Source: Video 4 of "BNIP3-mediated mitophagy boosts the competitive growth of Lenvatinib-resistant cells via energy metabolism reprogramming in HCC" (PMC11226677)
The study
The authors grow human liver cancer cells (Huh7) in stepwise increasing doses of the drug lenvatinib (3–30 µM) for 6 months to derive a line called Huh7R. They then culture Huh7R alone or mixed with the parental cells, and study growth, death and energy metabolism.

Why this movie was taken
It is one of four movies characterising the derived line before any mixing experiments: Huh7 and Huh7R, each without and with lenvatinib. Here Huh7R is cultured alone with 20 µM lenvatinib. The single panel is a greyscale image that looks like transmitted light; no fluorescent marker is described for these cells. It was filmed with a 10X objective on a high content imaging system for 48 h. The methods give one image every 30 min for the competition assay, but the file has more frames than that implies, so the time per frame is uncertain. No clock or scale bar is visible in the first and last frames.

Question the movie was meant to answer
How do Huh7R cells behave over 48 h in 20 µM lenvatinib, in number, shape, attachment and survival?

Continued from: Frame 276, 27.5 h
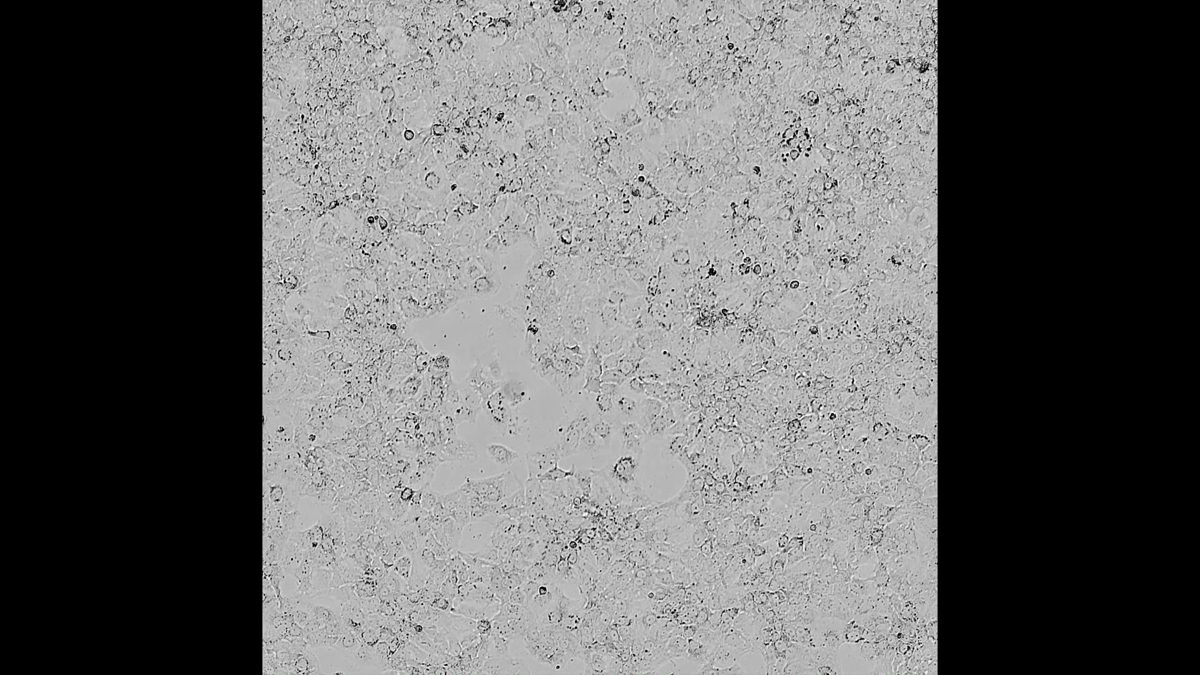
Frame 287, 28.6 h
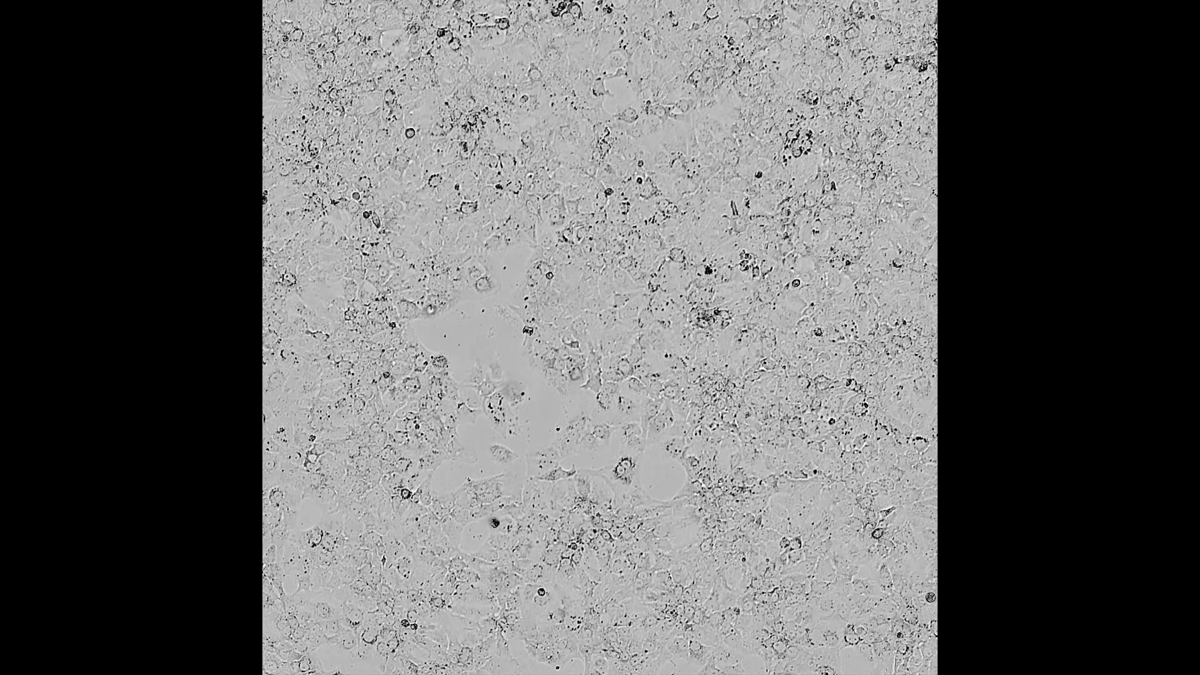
Huh7R cells in 20 µM lenvatinib are pulling on one another within the sheet, while its free edges barely advance. In the right-hand region, above the group of round bodies, cells draw into a dark branched strand by 27.7 h. The strand tightens by 28.2 h and partly loosens by 28.6 h. A new radial focus forms farther down the same region, and the older star-shaped focus persists. Actomyosin contraction passed through junctions probably drives this, around dying cells or during local rearrangement; without markers the two cannot be separated.

The group of round bodies stays compact instead of spreading, so apoptotic fragmentation now looks likelier than division. A dark body appears in the central gap at 28.2 h and is gone by 28.6 h, when a blurred one lies in a pocket below; these are probably floating dead cells or debris, not migrating cells.

Steps at about 27.2, 27.7, 28.2 and 28.6 h fit half-hourly exposures.

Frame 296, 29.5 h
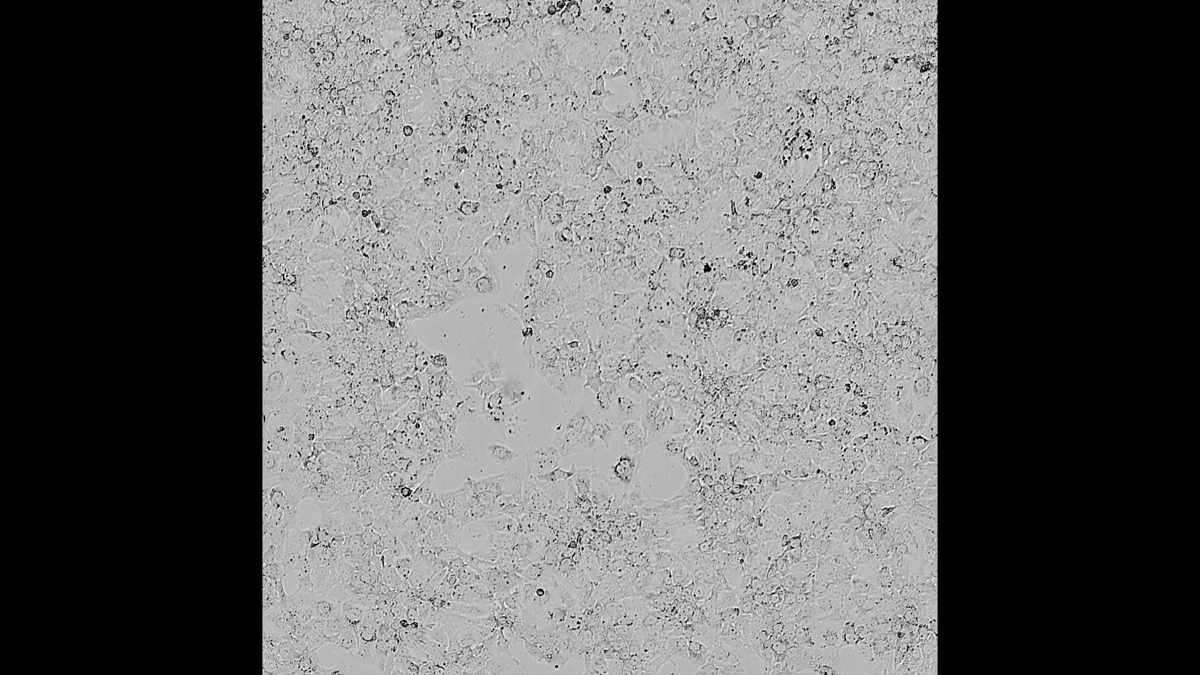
Huh7R cells keep exerting local tension in 20 µM lenvatinib, while the free margins barely move: the central gap and the rounded pocket below it remain open with nearly the same outlines. In the right-hand region, the dark branched strand goes on loosening, its dark hub dispersing until mainly one straight arm is left, while the radial focus farther down draws in more tightly. Actomyosin pulling through junctions probably explains both, whether around dying cells or during rearrangement. One site relaxing while another tightens suggests local pulls rather than contraction of the whole sheet.

Round cells take different courses. One in the right-hand sheet loses its smooth outline and becomes granular and knobbly, suggesting blebbing or early fragmentation. Another, near the right margin of the central gap, was round for only one exposure and no longer stands out; so short a rounding fits mitosis and flattening, although no daughters can be identified. A round body at the far right edge and the blurred body in the pocket below the central gap both vanish after a single exposure, so they were probably floating dead cells or debris.

These changes share one step at 29.1 h, so their order is hidden and half-hourly exposure remains likely.

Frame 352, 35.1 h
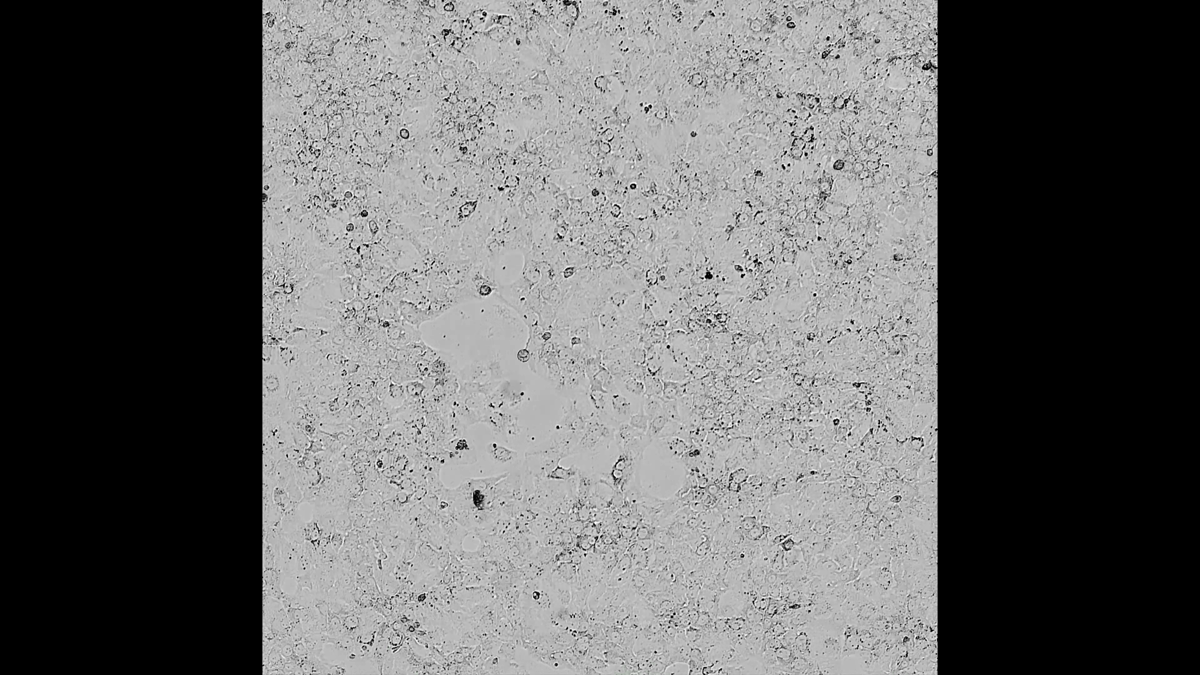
Huh7R cells are still closing openings in 20 µM lenvatinib, partly by cooperative bridging. Cells above the central gap form a thin, curved bridge that, by about 32 h, has pinched its upper arm into a separate round pocket, and neighbours fill the remnant of the upper gap. Lamellipodial crawling, with actomyosin tension along the joined edge, would explain the smooth outlines; the main gap shrinks only slightly.

A spread cell on that bridge contracts at about 31.7 h and is still round at 35.1 h, so mitosis is possible but delay or death is increasingly likely. On the right margin, a body round since 29.5 h turns dark and blebbed after 32.6 h and is a large pale sphere by about 34.7 h, probably a dying cell that swells. Beside it, a flat neighbour contracts into a second compact body at about 32.6 h, so the two are not daughters. The dark clumps near the rounded pocket's left at 33–34 h arrive too abruptly for local death and probably settled from the medium.

The star-shaped focus in the right-hand region loosens but keeps its dark centre, so this contraction outlasts the transient ones. The large cell beside the rounded pocket changes shape around its two nuclei and stays attached, which supports viability.

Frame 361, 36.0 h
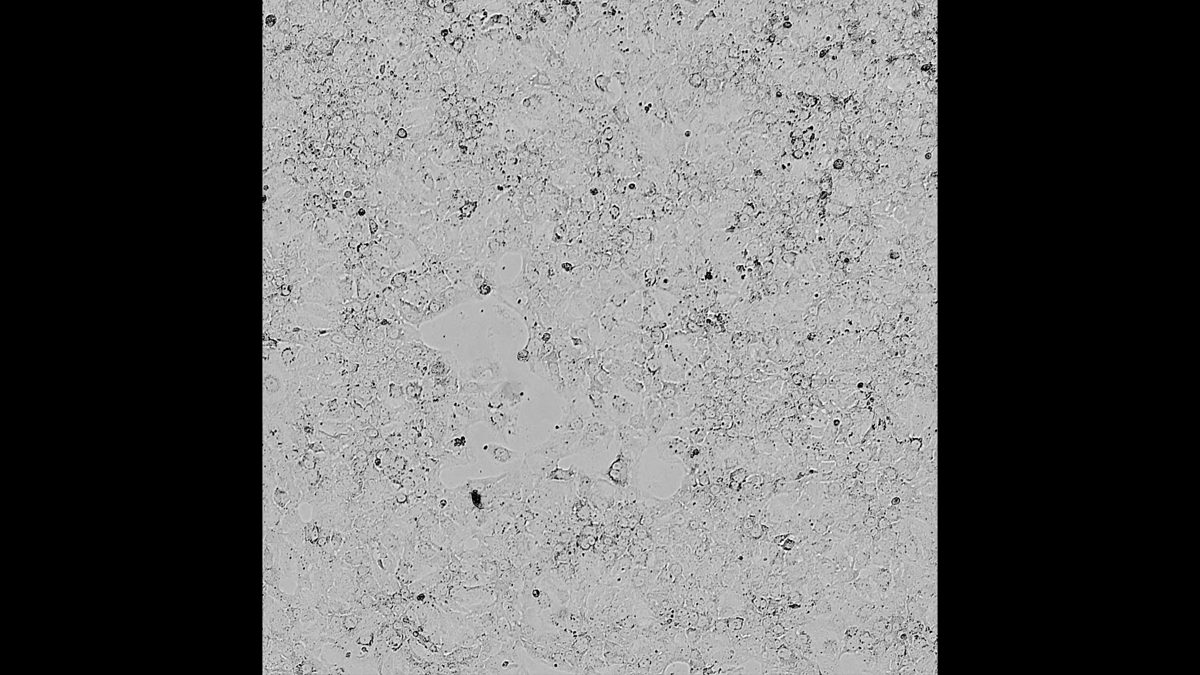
Huh7R cells are still remodelling in 20 µM lenvatinib, with local tension and single-cell shape changes rather than a broad advance. In the right-hand sheet, granular cells draw into a longer, darker strand below a large round cell, probably through actomyosin pulling across junctions, although a dying cell or gathered debris could contribute. That cell has been round only since about 34.6 h, which is still compatible with mitosis. The central gap barely changes, but a small hole in the sheet below it is largely filled, so short-range spreading continues.

On the central gap's right margin, the pale swollen body loses its smooth outline and becomes smaller and knobbly, as a dying cell would, while its compact neighbour does not change. The bridge cell is still round after about 4 h, which further favours delay or death over ordinary mitosis. By contrast, the large cell beside the rounded pocket broadens around its two nuclei, supporting viability.

Most change arrives in one step by 35.6 h, hiding the order of events.

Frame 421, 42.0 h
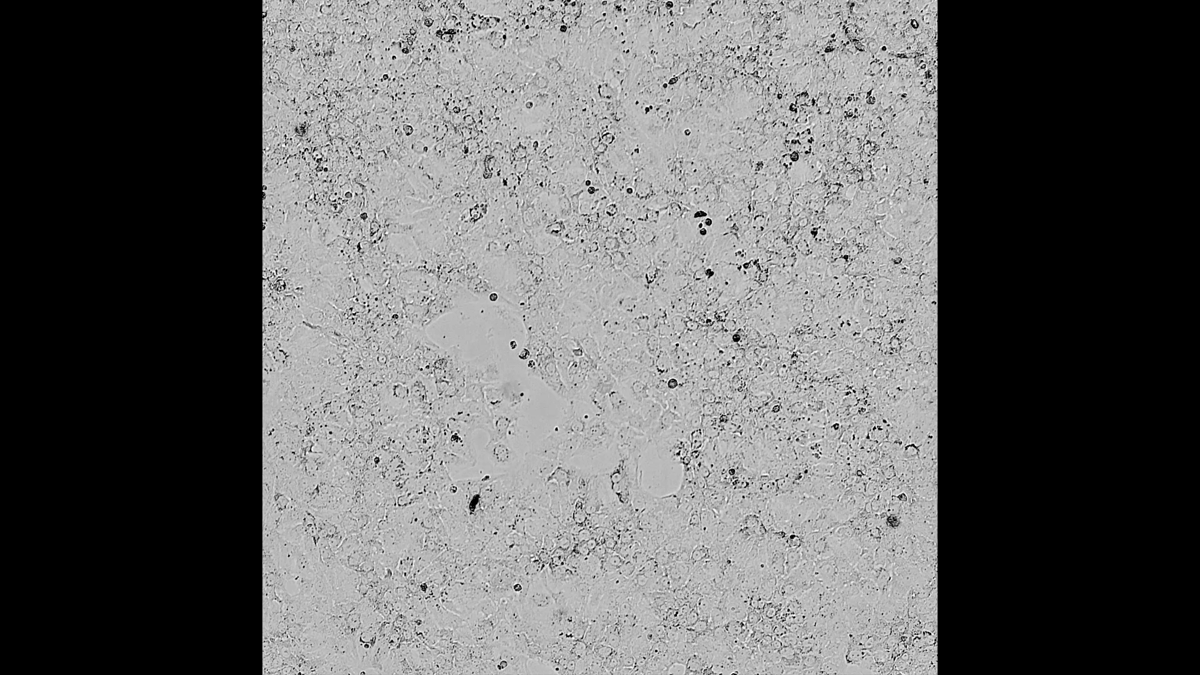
Huh7R cells keep closing small openings in 20 µM lenvatinib, while some rounded cells recover and others stall or die within a mostly intact sheet. The round pocket above the central gap fills by 42 h, so crawling and cooperative bridging persist, yet the larger gap only narrows. In the right-hand sheet the dark strand disperses, probably as actomyosin tension relaxes. The large round cell above it is gone by 36.6 h after about 2 h of rounding, which fits mitosis, although flat daughters cannot be identified and it may have detached.

The bridge cell stays round for about 8 h and then spreads again, lying flat beside the margin by 41 h, so prolonged rounding in this drug is not always death. A separate round body crosses from the sheet to its right, reaches its side at about 37.6 h and stays on the margin; it is probably a loose cell, not a daughter. In the upper sheet, a touching pair stays compact for about 4 h, favouring dying or stalled cells. A dense body that appears at 37.6 h, is absent for about an hour and returns becomes a crescent with round bodies beside it by about 40 h, so it probably settled as dead cells from the medium.

The large cell beside the rounded pocket narrows and turns more granular by 41–42 h, but both its nuclei remain visible; it may be stretching along the edge or failing.

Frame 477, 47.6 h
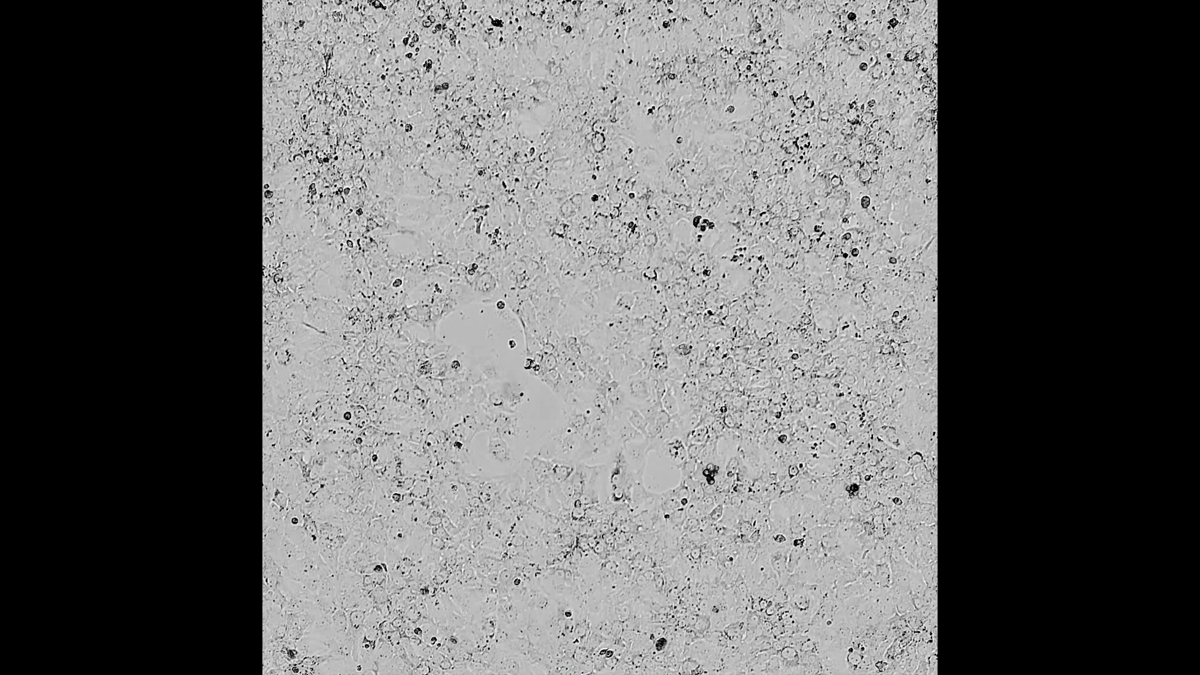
Huh7R cells are holding a largely intact sheet in 20 µM lenvatinib, but gap closure is slowing as rounded bodies accumulate. The central gap narrows only slightly. The rounded pocket below it loses its pointed corner and becomes a smaller, smooth oval, while a cell beside the central gap stretches thinly along its curved margin by about 45 h. Both fit actomyosin tension carried between joined edge cells, with little crawling.

Much of the conspicuous dark material is mobile. A dense clump at lower left becomes a cluster of round bodies by 44.8 h and is gone by 46.7 h, while another gathers right of the rounded pocket by 45.7 h from round bodies that approach over about an hour. These are probably loose aggregates of dead cells, so they do not map local death. Isolated round bodies look more numerous by 47.6 h, suggesting some real increase in death or stalling, although settling contributes.

The bridge cell remains spread, while the loose round body beside it is still lodged on the margin without flattening. The granular cell beside the rounded pocket has narrowed further and its two nuclei lie farther apart; it could be stretched along the edge or failing.

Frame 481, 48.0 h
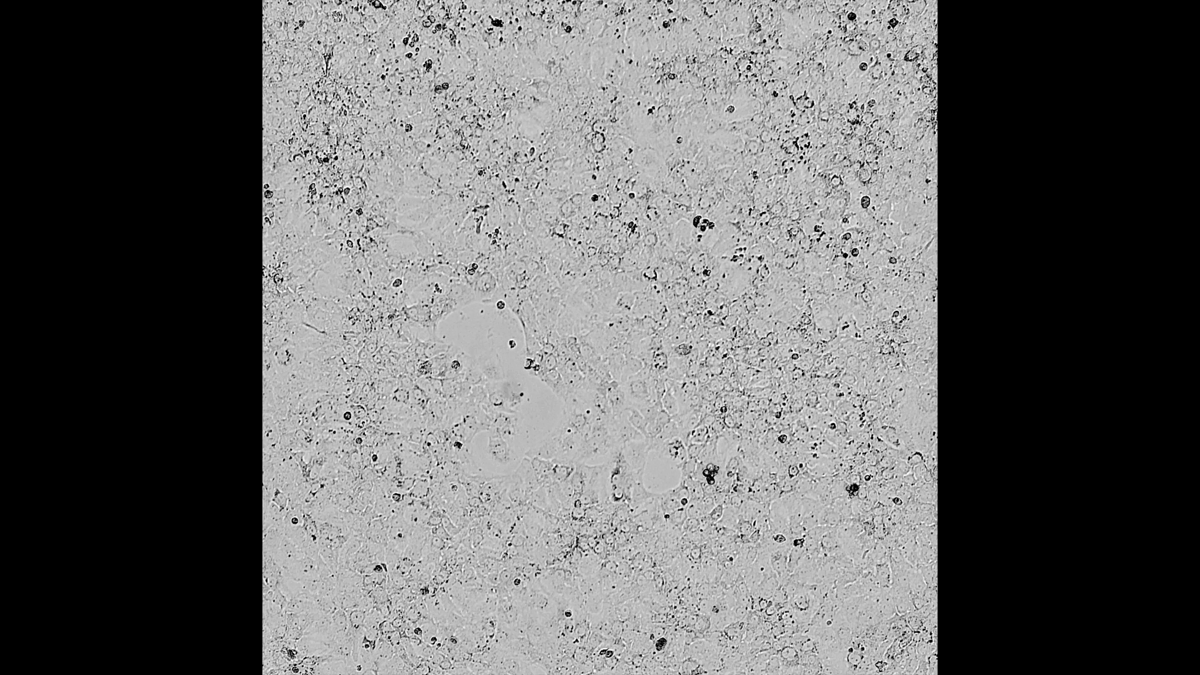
The Huh7R population shows no detectable change over this last interval: the central gap and the rounded pocket below it keep their margins, and every round body and dark aggregate stays in place, even the loose clumps that moved readily before. The file is therefore most likely repeating its final exposure, so this stillness is not evidence that the cells have stopped moving or dividing.

The endpoint is a largely continuous sheet of attached, granular cells with scattered round or fragmented ones. Over the movie, Huh7R cells in 20 µM lenvatinib kept adhering, crawling and closing gaps, with a few probable divisions in the first day, while a minority died or stalled and at least one long-rounded cell spread again. That fits survival and spreading with little dependence on the inhibited receptors, but how much of the gain came from proliferation stays unresolved, because few daughters could be followed and frames are probably missing near 21.6 h. Whether the drug raised the death rate needs matched counts in the untreated Huh7R movie.

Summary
Huh7R cells behave as an epithelial sheet: they adhere, crawl, hold junctions and pull on neighbours, while single cells divide or die. At 0 h they form loose, polygonal islands with bare substrate between them. By 1–2 h a rounded cell with a probable metaphase plate becomes two bodies that flatten, and other pairs form, so a few cells complete division in 20 µM lenvatinib, while others fragment. From 8 to 20 h islands join slowly, and from about 15 h radial contractions form; some fade within hours, others last many hours, and at least one probably surrounds a dying cell. At 21.6 h coverage jumps too abruptly for crawling, and the companion movies break at nearly the same point, so hours are probably missing and later times are uncertain. At 26.6 h the sheet is nearly continuous. Cells then bridge and fill small openings (about 32–42 h), probably by crawling and actomyosin tension, while the central gap and the rounded pocket below it only narrow. A bridge cell that was round for about 8 h spreads again by 41 h. Round bodies and mobile dead-cell aggregates become conspicuous by 47.6–48 h, but most of the sheet stays attached.

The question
The movie answers partly. Attachment and survival of most cells are clear: the islands at 0 and 8.0 h become a broad sheet by 26.6 h that is still attached at 35.1 and 48.0 h. Shape changes from distinct polygonal cells to flat, crowded, granular ones, with scattered round or fragmented cells. Number probably rises, supported by the divisions at 1–2 h and near 17–18 h and by greater coverage, but spreading contributes and cells were not counted. Compact dark bodies rise from about 50 per field near 27 h to 80–95 after 46 h, suggesting late death or stalling, although settling blurs this; in the untreated Huh7R movie they stay near 20–30. In the companion movie of parental cells at the same dose, most cells also stay attached but the islands remain separate with no lasting gain in coverage. That contrast fits resistance, but each condition is one field and this one started denser.

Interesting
First, cells look much more granular at 26.6 h than at 8.0 h. Dark granules already rise steadily before the jump, while untreated Huh7R shows little rise and parental cells in the drug also acquire perinuclear granules. Lipid droplets, enlarged lysosomes or autophagic vesicles could reflect altered metabolism or drug handling. Confidence is low to moderate, because contrast changed across the jump, density differs and surface debris may contribute. BODIPY, LysoTracker and LC3 imaging, with and without drug, would separate these.

Second, rounding does not predict fate. Some cells flatten within 1–2 h, as after mitosis; others bleb or swell and do not recover; the bridge cell is round for about 8 h (31.7–40 h) and then spreads. Transient loss of adhesion, delayed mitosis or mitotic slippage could explain that recovery. I am confident of the shape change, not its cause. Fluorescent histone, FUCCI and caspase-3/7 reporters would test this.

Third, the central gap and the rounded pocket below it persist while smaller openings close, with smooth margins by 48.0 h. In other epithelia, crawling gives rough edges and contraction of an actomyosin cable gives round, smooth ones (PMC4510701). Limited edge crawling, contractile margins or a poorly adhesive patch could explain it. Persistence is clear, cause uncertain. Matrix recoating, myosin staining, EdU labelling at the margins and drug washout would discriminate.

